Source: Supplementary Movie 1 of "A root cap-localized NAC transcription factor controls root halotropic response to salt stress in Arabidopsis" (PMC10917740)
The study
The authors grow Arabidopsis thaliana seedlings on vertical split-agar plates, where salt diffuses from one part of the medium into the other, and test whether SMB, a transcription factor found in the root cap, plays a part in how roots direct their growth in a salt gradient.

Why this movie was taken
It compares wild type (Col-0) with smb-3, a line with a T-DNA insertion in the SMB gene. Three-day-old seedlings were moved to split-agar medium with 250 mM NaCl in the lower right part, root tips about 0.5 cm above the diagonal boundary. Greyscale brightfield images from a stereo microscope tilted for vertical plates; no fluorescent marker. By the labels and the three seedlings per genotype stated, the left three should be Col-0 and the right three smb-3. The white arrow gives the direction of NaCl diffusion (towards upper left). Imaged every 5 min according to the legend; distinct frames in this file seem to be about 16 min apart. Printed clock (h:min) runs from 00:00 to 72:45. Scale bar 2 mm.

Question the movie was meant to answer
How do the growth and direction of Col-0 and smb-3 roots change over time in a salt gradient, and do the genotypes differ?

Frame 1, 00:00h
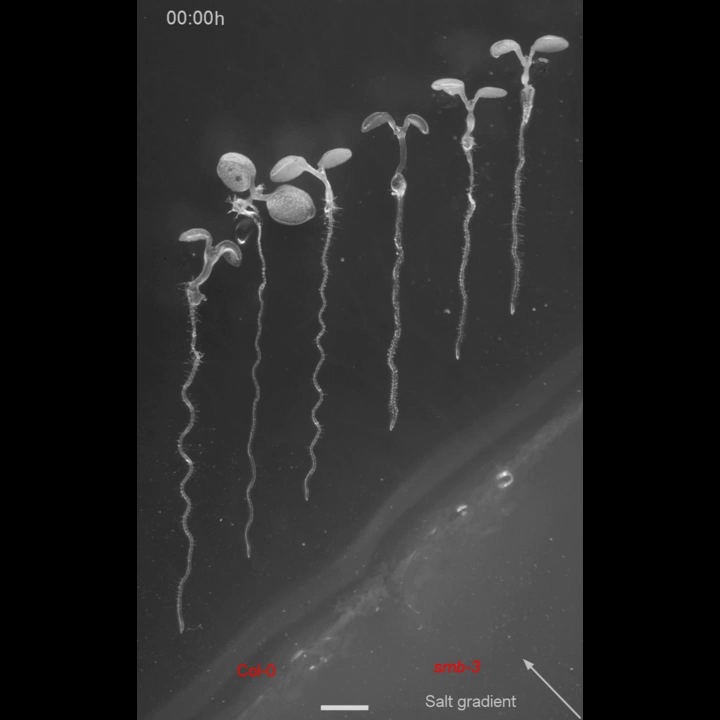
Six seedlings are steering their primary roots by gravity, and salt is about to become a competing cue. In each root, the meristem makes cells that lengthen in the elongation zone just behind the tip, while the root cap covers the tip and senses the surroundings. From other work, sedimenting starch-filled plastids in the columella report gravity, and auxin flows back through the lateral root cap and epidermis; more auxin on one flank slows elongation there and bends the root. In halotropism, salt shifts this auxin asymmetry so that the root turns away from the higher concentration. SMB, a NAC transcription factor, drives root cap maturation and the timely death of lateral root cap cells, so its loss could disturb this route.

At the start, all six tips point roughly downward above the agar boundary, with no bend away from the salt side, so gravity still dominates and little salt has probably reached them. The Col-0 roots carry regular waves, a record of earlier growth along the agar surface; the smb-3 roots are straighter and shorter, about 9–10 mm against 12–14 mm. With three seedlings each, that may reflect slower growth or later germination. Root hairs mark mature epidermis in both genotypes, and the cotyledons are open.

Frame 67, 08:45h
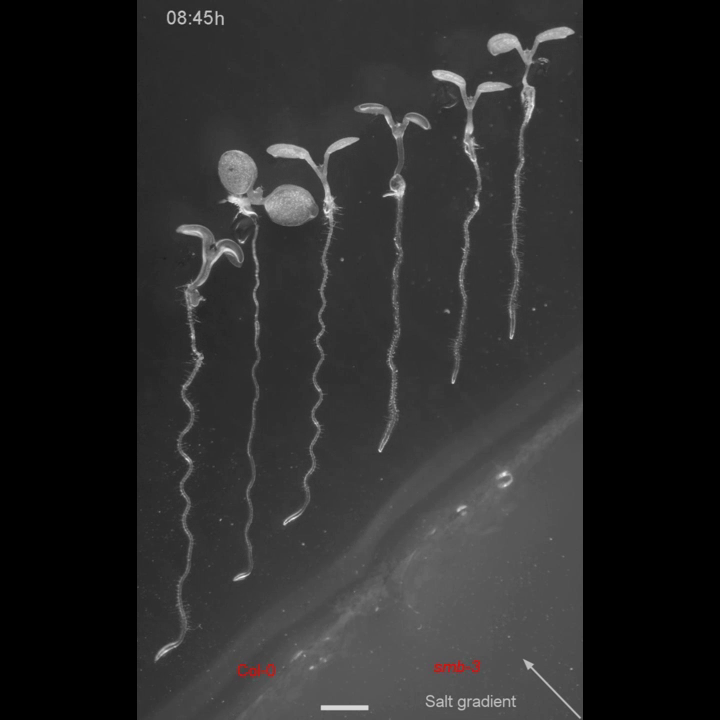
The Col-0 roots have begun to turn away from the salt, overriding the downward growth they started with. One seedling's tip leans away from about 01:30 and a second by 02:50, both reaching about 30–37° by 04:15; the third follows from about 05:00. By 08:45 all three lie roughly 45–65° from vertical. This timing fits salt diffusing across the 4–5 mm of agar between boundary and tips. An isolated wave could explain one bend, but all three turn the same way, and more steeply than most of their earlier waves.

The bend forms just behind the tip, so cells on the flank away from the salt must be elongating less. From other work, salt promotes PIN2 internalisation on the exposed side (PMC6972530) and auxin is rerouted to the opposite side (PMC5047658); no auxin is visible here.

The smb-3 roots respond less: one leans about 25°, having started at about 15°, while the other two stay within about 15° of vertical. They still grow, about 1 mm against 1.1–1.6 mm in Col-0, and started at similar distances from the boundary. The defect may therefore lie in redirecting growth, though slower elongation could also delay bending.

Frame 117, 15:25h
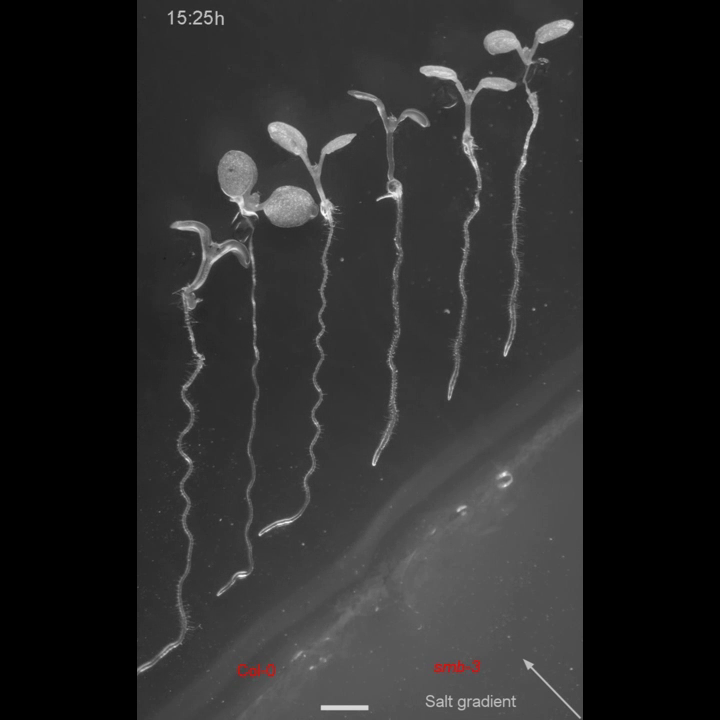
The Col-0 roots now hold their salt-induced direction instead of returning to downward growth, so halotropism and gravitropism seem to be settling into a compromise. One tip extends about 62° from vertical, peaking near 70° around 12:00 before easing back, and draws away from the boundary. The leftmost grows at about 50°, nearly parallel to the boundary, until it reaches the edge of view at about 13:50. The remaining one, about 65° from vertical at 08:45, curves back to about 40–45° by 12:00, then runs roughly parallel to the boundary. Such partial returns are probably gravity reasserting itself as the auxin asymmetry weakens, although residual waving could contribute.

The smb-3 roots keep growing steeply, about 11–25° from vertical, so all three tips move closer to the salt. They add roughly 0.6–0.8 mm, against 0.9–1.15 mm in Col-0. The smb-3 roots have now grown about as much in total as Col-0 had when it turned, which weakens slow elongation as the explanation. A failure to sense salt, or to redirect auxin through the root cap, remains plausible. Elongation continues in both genotypes, so salt has not stopped growth.

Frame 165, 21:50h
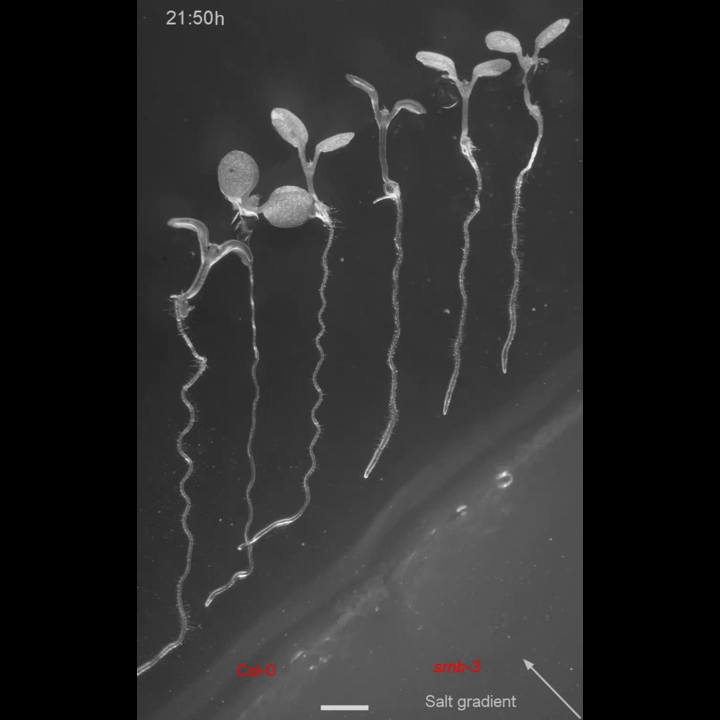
The genotypes keep diverging in direction even where their growth rates match, which supports a steering defect in smb-3. The second Col-0 root slows to about 0.65–0.7 mm, matching the smb-3 roots at 0.6–0.7 mm, yet it still grows roughly parallel to the salt boundary, about 45–50° from vertical. The third Col-0 root adds about 1 mm at 55–60°, moving slightly away from salt and crossing its neighbour's root; touch may contribute to the small kink at its tip. The first has left the view.

The smb-3 tips all move closer to the salt. The one nearest Col-0 leans about 25–30°, the middle about 15–20°, and the rightmost grows almost straight down. Gravitropism therefore appears to work in smb-3, while the salt cue shifts it only weakly. Probably the mutant cap builds too small or too brief an auxin asymmetry to counter gravity, but impaired salt sensing would look the same here. Continued elongation suggests salt at the tips remains tolerable.

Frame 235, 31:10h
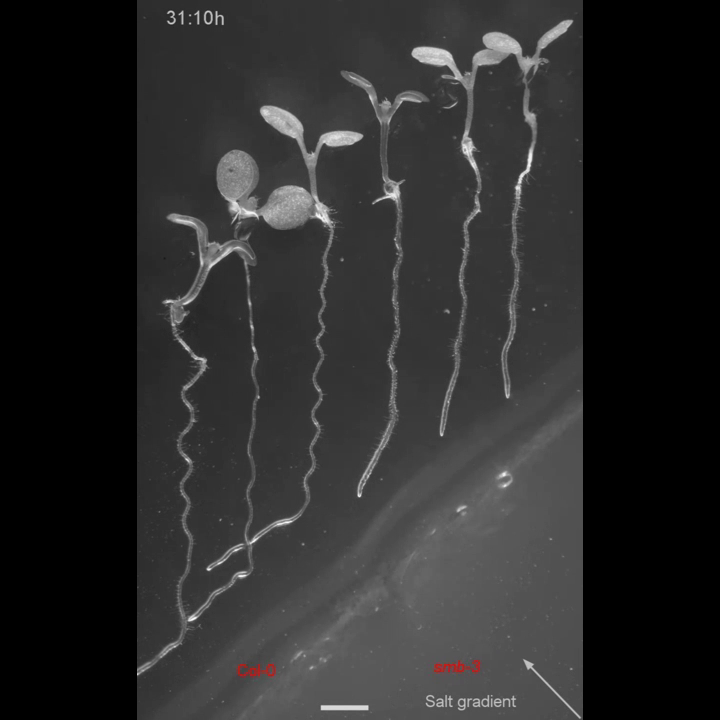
The smb-3 roots are losing the small lean they had and returning to gravity-guided growth, while Col-0 keeps its salt-induced course. The new growth of the smb-3 root nearest Col-0 steepens from about 25–30° to 17° from vertical, and the middle one to about 8°. The rightmost now curves slightly past vertical toward the salt side. All three move closer to the boundary. Probably whatever auxin asymmetry the mutant builds is too weak or short-lived to oppose gravity, although a flattening salt gradient could also weaken the cue.

Two Col-0 roots can still be followed. One extends about 1.55 mm at 57°, drawing slowly away from salt. The other adds about 0.95 mm at 48–53°, roughly parallel to the boundary, until it reaches the older part of its neighbour's root. The smb-3 roots add 0.8–1.05 mm, much like this slower Col-0 root, so similar elongation with different headings again points to steering. The same Col-0 root also shows a small nub on its mature zone from about 26:30, possibly an emerging lateral root.

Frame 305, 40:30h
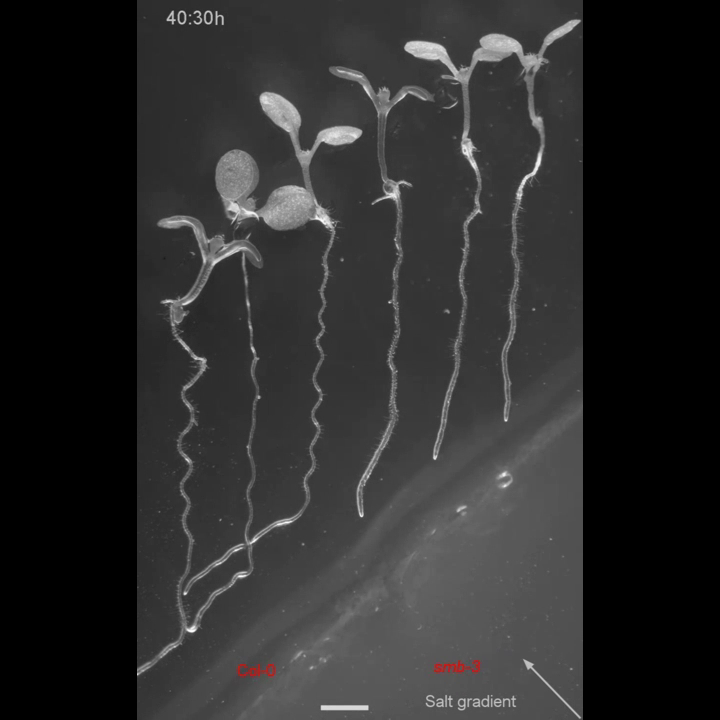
The smb-3 roots continue to follow gravity more than salt. The root nearest Col-0 has lost its lean, its tip curving through vertical to point very slightly toward the salt; the rightmost stays nearly vertical. The middle root leans about 15–17° away again; such small deviations probably reflect a weak salt response or ordinary waving. All three draw closer to the boundary, adding about 0.85–1.05 mm, so salt has still not halted elongation.

The freely growing Col-0 root adds about 1.4 mm but steepens from about 57° to 44°, now roughly parallel to the boundary. Gravity is probably regaining influence as the gradient flattens or the root adapts; neither is visible. This root has just reached its neighbour's older root. The other Col-0 root, pressed against that same root, gains only about 0.4–0.5 mm: its end slides down along the obstacle and hooks, so that the tip points into it, nearly horizontally. That is probably mechanical obstruction, so its slowing and heading no longer report halotropism.

Small buds now stand on mature zones in both genotypes: a second nub on this obstructed Col-0 root from about 35:50, and one on the smb-3 root nearest Col-0 from about 37:00. Both are probably lateral roots emerging.

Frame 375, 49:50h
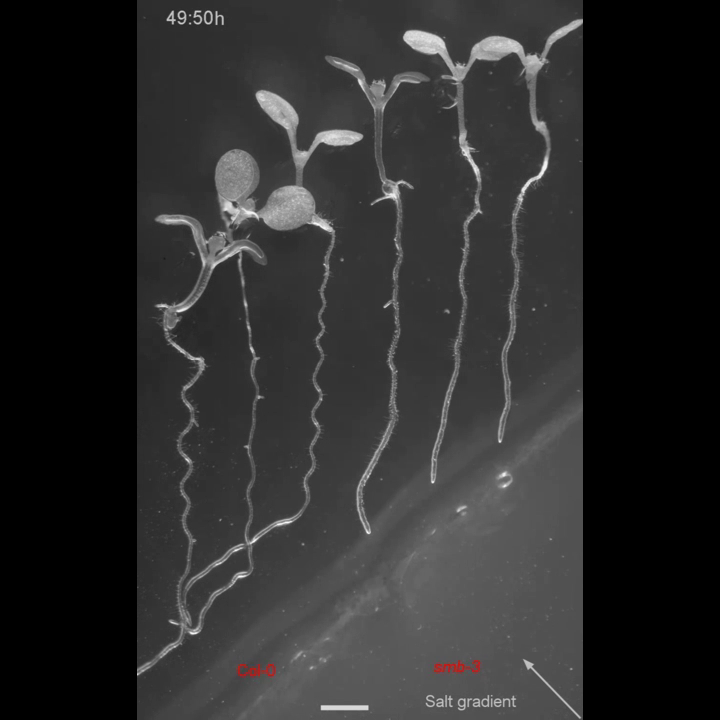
The smb-3 roots still do not hold a course away from the salt, and their headings now differ from root to root. The one nearest Col-0 has curved past vertical and grows about 25° toward the salt side, the middle one is within about 5° of vertical, and the rightmost leans about 17° away. All three draw closer to the boundary, adding about 0.8, 1.0 and 0.9 mm. Swings in both directions look more like waving around the gravity vector than a graded salt response, though a weak residual cue or local gradient differences remain possible.

The bud on the smb-3 root nearest Col-0 lengthens steadily to about 0.4 mm, probably as a lateral root. The one on the second Col-0 root reaches about 0.25 mm, so both genotypes seem able to branch.

The obstructed Col-0 tip frees itself. From about 45:30 it emerges on the far side of its neighbour's root, continuous with the hooked part behind it, at first pointing obliquely upward away from salt, then nearly horizontally. A hook set by contact could launch it this way, and salt avoidance could help. The other Col-0 tip adds about 1.3 mm downward along the same neighbour and into the hook. Contact steers both, so neither heading is a clean test of halotropism.

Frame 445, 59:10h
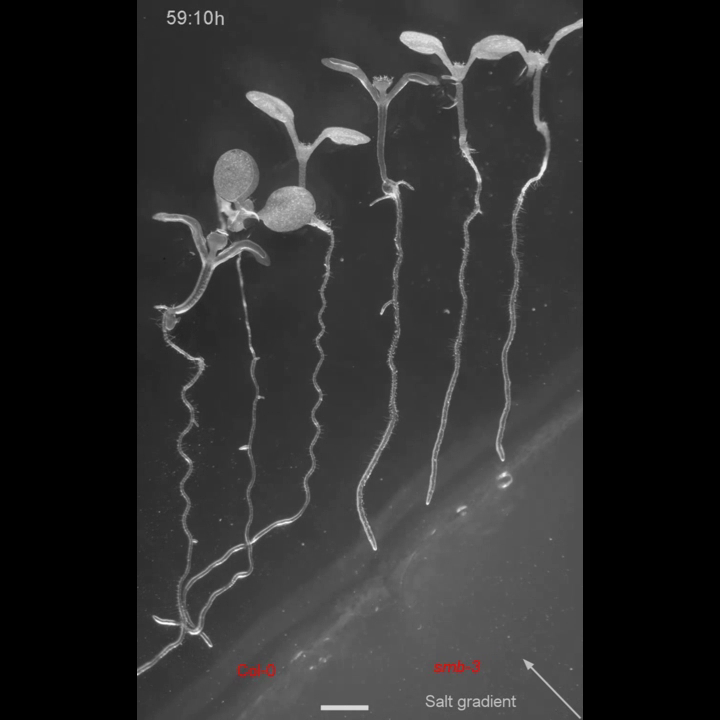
The smb-3 roots keep tracking gravity with swings to either side, still without a sustained turn away from salt. The rightmost reverses its earlier lean and ends pointing toward the salt side, the middle leans about 12–15° away, and the root nearest Col-0 eases from about 25° to 20° toward it. They add roughly 0.75–0.95 mm and near the boundary, so neither growth nor gravity response has failed.

The side organ on the smb-3 root nearest Col-0 roughly doubles in length and bends downward, strengthening the lateral-root reading: its own tip probably now senses gravity. The bud on the second Col-0 root also nearly doubles, to about 0.45 mm, and thickens, while an older stub higher on that root has stopped. Both genotypes are probably branching.

At the Col-0 tangle, the second root's primary tip extends about 0.7 mm nearly horizontally away from salt and begins to curve upward. The third root's tip, which had grown down into its neighbour's hook, passes it and emerges on the other side from about 54:00, growing obliquely downward toward the salt. Contact has set these opposite headings, so neither is a clean test of halotropism, but both roots can still elongate.

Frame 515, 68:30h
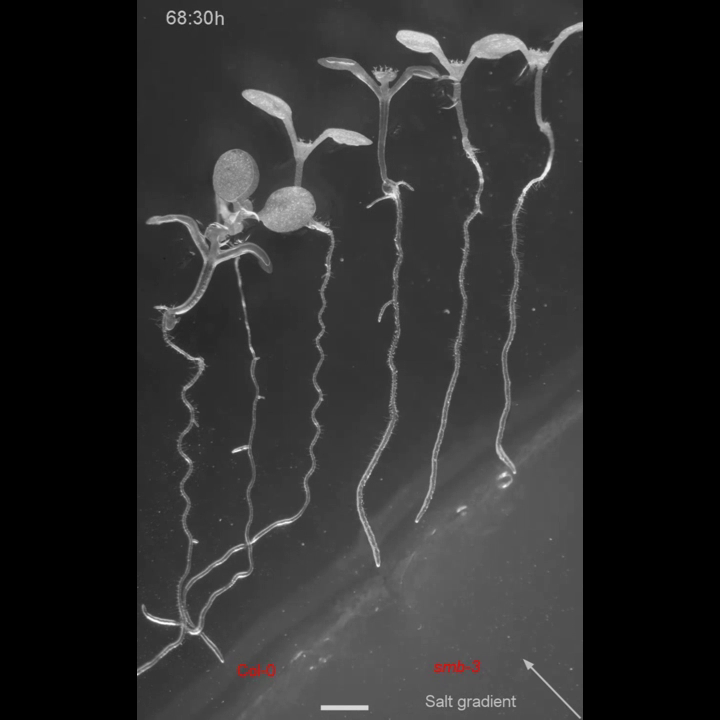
The smb-3 roots now diverge from one another, with no shared course away from salt. The middle one bends to about 30° away, roughly its strongest lean so far, so the mutant can probably still respond weakly at higher salt, though waving remains possible. The root nearest Col-0 eases back to about 10° toward the salt side. The rightmost swings to over 40° toward it as it reaches the boundary, but it passes a small obstacle in the agar there, so contact may be steering it. They still add about 0.75–0.9 mm each, so salt has not stopped elongation.

At the Col-0 tangle, the second root's primary tip curves upward to about 45° above horizontal, almost straight away from the salt boundary and against gravity, adding about 0.65 mm. A strong halotropic response could do this, but so could contact or loss of agar support. The third root's tip grows about 0.8 mm obliquely downward toward the salt, about 35° from vertical, so the two roots together give no consistent answer. That is also less than its earlier 1.3 mm over a similar period; nearing the salt may be slowing it.

Lateral-like organs elongate in both genotypes: the smb-3 one keeps growing downward, while the Col-0 one is still near horizontal.

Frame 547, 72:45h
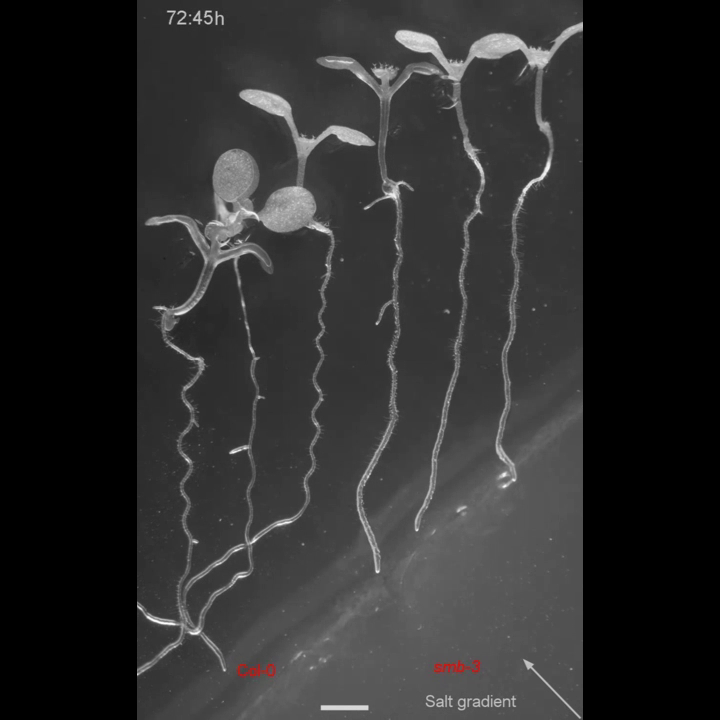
All three smb-3 primary roots end the movie realigning with gravity, even as they come up against the salt boundary. The middle root loses its roughly 30° lean away from salt, and its newest growth is nearly vertical, so that lean looks more like a transient swing than a sustained halotropic turn. The root nearest Col-0 also straightens, and the rightmost turns downward beside the obstacle, where contact may still guide it. They add only about 0.25–0.35 mm in 4.25 h, perhaps slightly slower than before; rising salt could be starting to restrain elongation, but the interval is short.

At the Col-0 tangle, the second root's upward-curving primary tip leaves view, while the third root's tip adds about 0.35 mm and steepens to about 15° from vertical, probably under gravity. It too now grows toward the salt, so after this contact Col-0 does not recover its earlier avoidance. Lateral-like organs lengthen slightly in both genotypes, as does one at the root–hypocotyl junction of the smb-3 seedling nearest Col-0.

Overall, the early, shared Col-0 turn remains the clearest evidence that smb-3 is impaired in salt-directed steering, while growth and gravitropism persist. Whether sensing or auxin redistribution fails cannot be seen here.

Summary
Root tips integrate gravity and salt cues. From other work, root cap columella cells sense gravity, and auxin carried back through the lateral root cap slows elongation on one flank; salt shifts that asymmetry (PMC5047658). At 00:00 all six roots grew roughly downward. Col-0 roots began turning away from salt between about 01:30 and 05:00, reached about 45–65° from vertical by 08:45, and mostly kept about 40–70° until 31:10, as a compromise with gravity. The last freely growing Col-0 root steepened to about 44° by 40:30. Contact then confounded the headings: one Col-0 tip slipped past its neighbour at about 45:30 and curved up, away from salt, while the other emerged at about 54:00 heading down toward it.

The smb-3 roots leaned about 11–25° at 15:25, partly lost that lean by 31:10, then swung to either side of vertical while approaching the boundary. They added roughly 6–7.5 mm over the movie, so elongation and gravity response persisted, perhaps slowing slightly at the end. Lateral-like buds became visible on mature primary roots from about 26:30 in Col-0 and 37:00 in smb-3.

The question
Partly answered. Col-0 roots turned early, together and lastingly away from salt, while smb-3 roots turned weakly and continued toward it. The frames at 08:45, 15:25 and 21:50 show this best; 31:10 extends it for two Col-0 roots. The smb-3 roots elongated somewhat more slowly, but still failed to turn after matching the growth Col-0 had made by its turn, so slow growth alone is an unlikely explanation. Only three seedlings per genotype, no salt-free control, one allele without complementation, one Col-0 tip lost from view and later tangling limit the conclusion. Auxin, sensing and root cap cells are not visible here. In the paper's companion recordings of the DR5 auxin reporter, one root per genotype, the Col-0 flank away from salt is roughly twice as bright as the salt side at about 9.5–16 h, while the smb-3 root shows no such bias. That favours failed auxin redistribution, but impaired sensing upstream of it stays possible.

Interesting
1. Root segments made after transfer look smoother than older ones, with few visible hairs in either genotype (40:30, 72:45), although the smb-3 root nearest Col-0 keeps sparse hairs on roughly its first 1.5 mm. Salt could suppress hair outgrowth independently of SMB. Confidence is low to moderate, because image resolution or agar contact could hide hairs. Count hairs at higher magnification with and without salt.

2. Col-0 roots lose their regular short waves after transfer, while smb-3 roots make slower, irregular swings. Salt, the new agar surface or altered touch response could change waving, and SMB might affect it. Confidence in the pattern is moderate, in the cause low. Compare both genotypes on salt-free split agar at several plate tilts.

3. The clearest Col-0 lateral-like organ stays nearly horizontal, pointing away from salt, while the smb-3 one bends downward (59:10–72:45); a Col-0 stub facing the salt stops at about 0.25 mm. Laterals might show SMB-dependent halotropism. However, the smb-3 organ is longer, and laterals normally hold their angle before a later downward bend (PMC5979548), so different stages could explain it; confidence is low. Measure many age-matched laterals, with the gradient applied from either side.

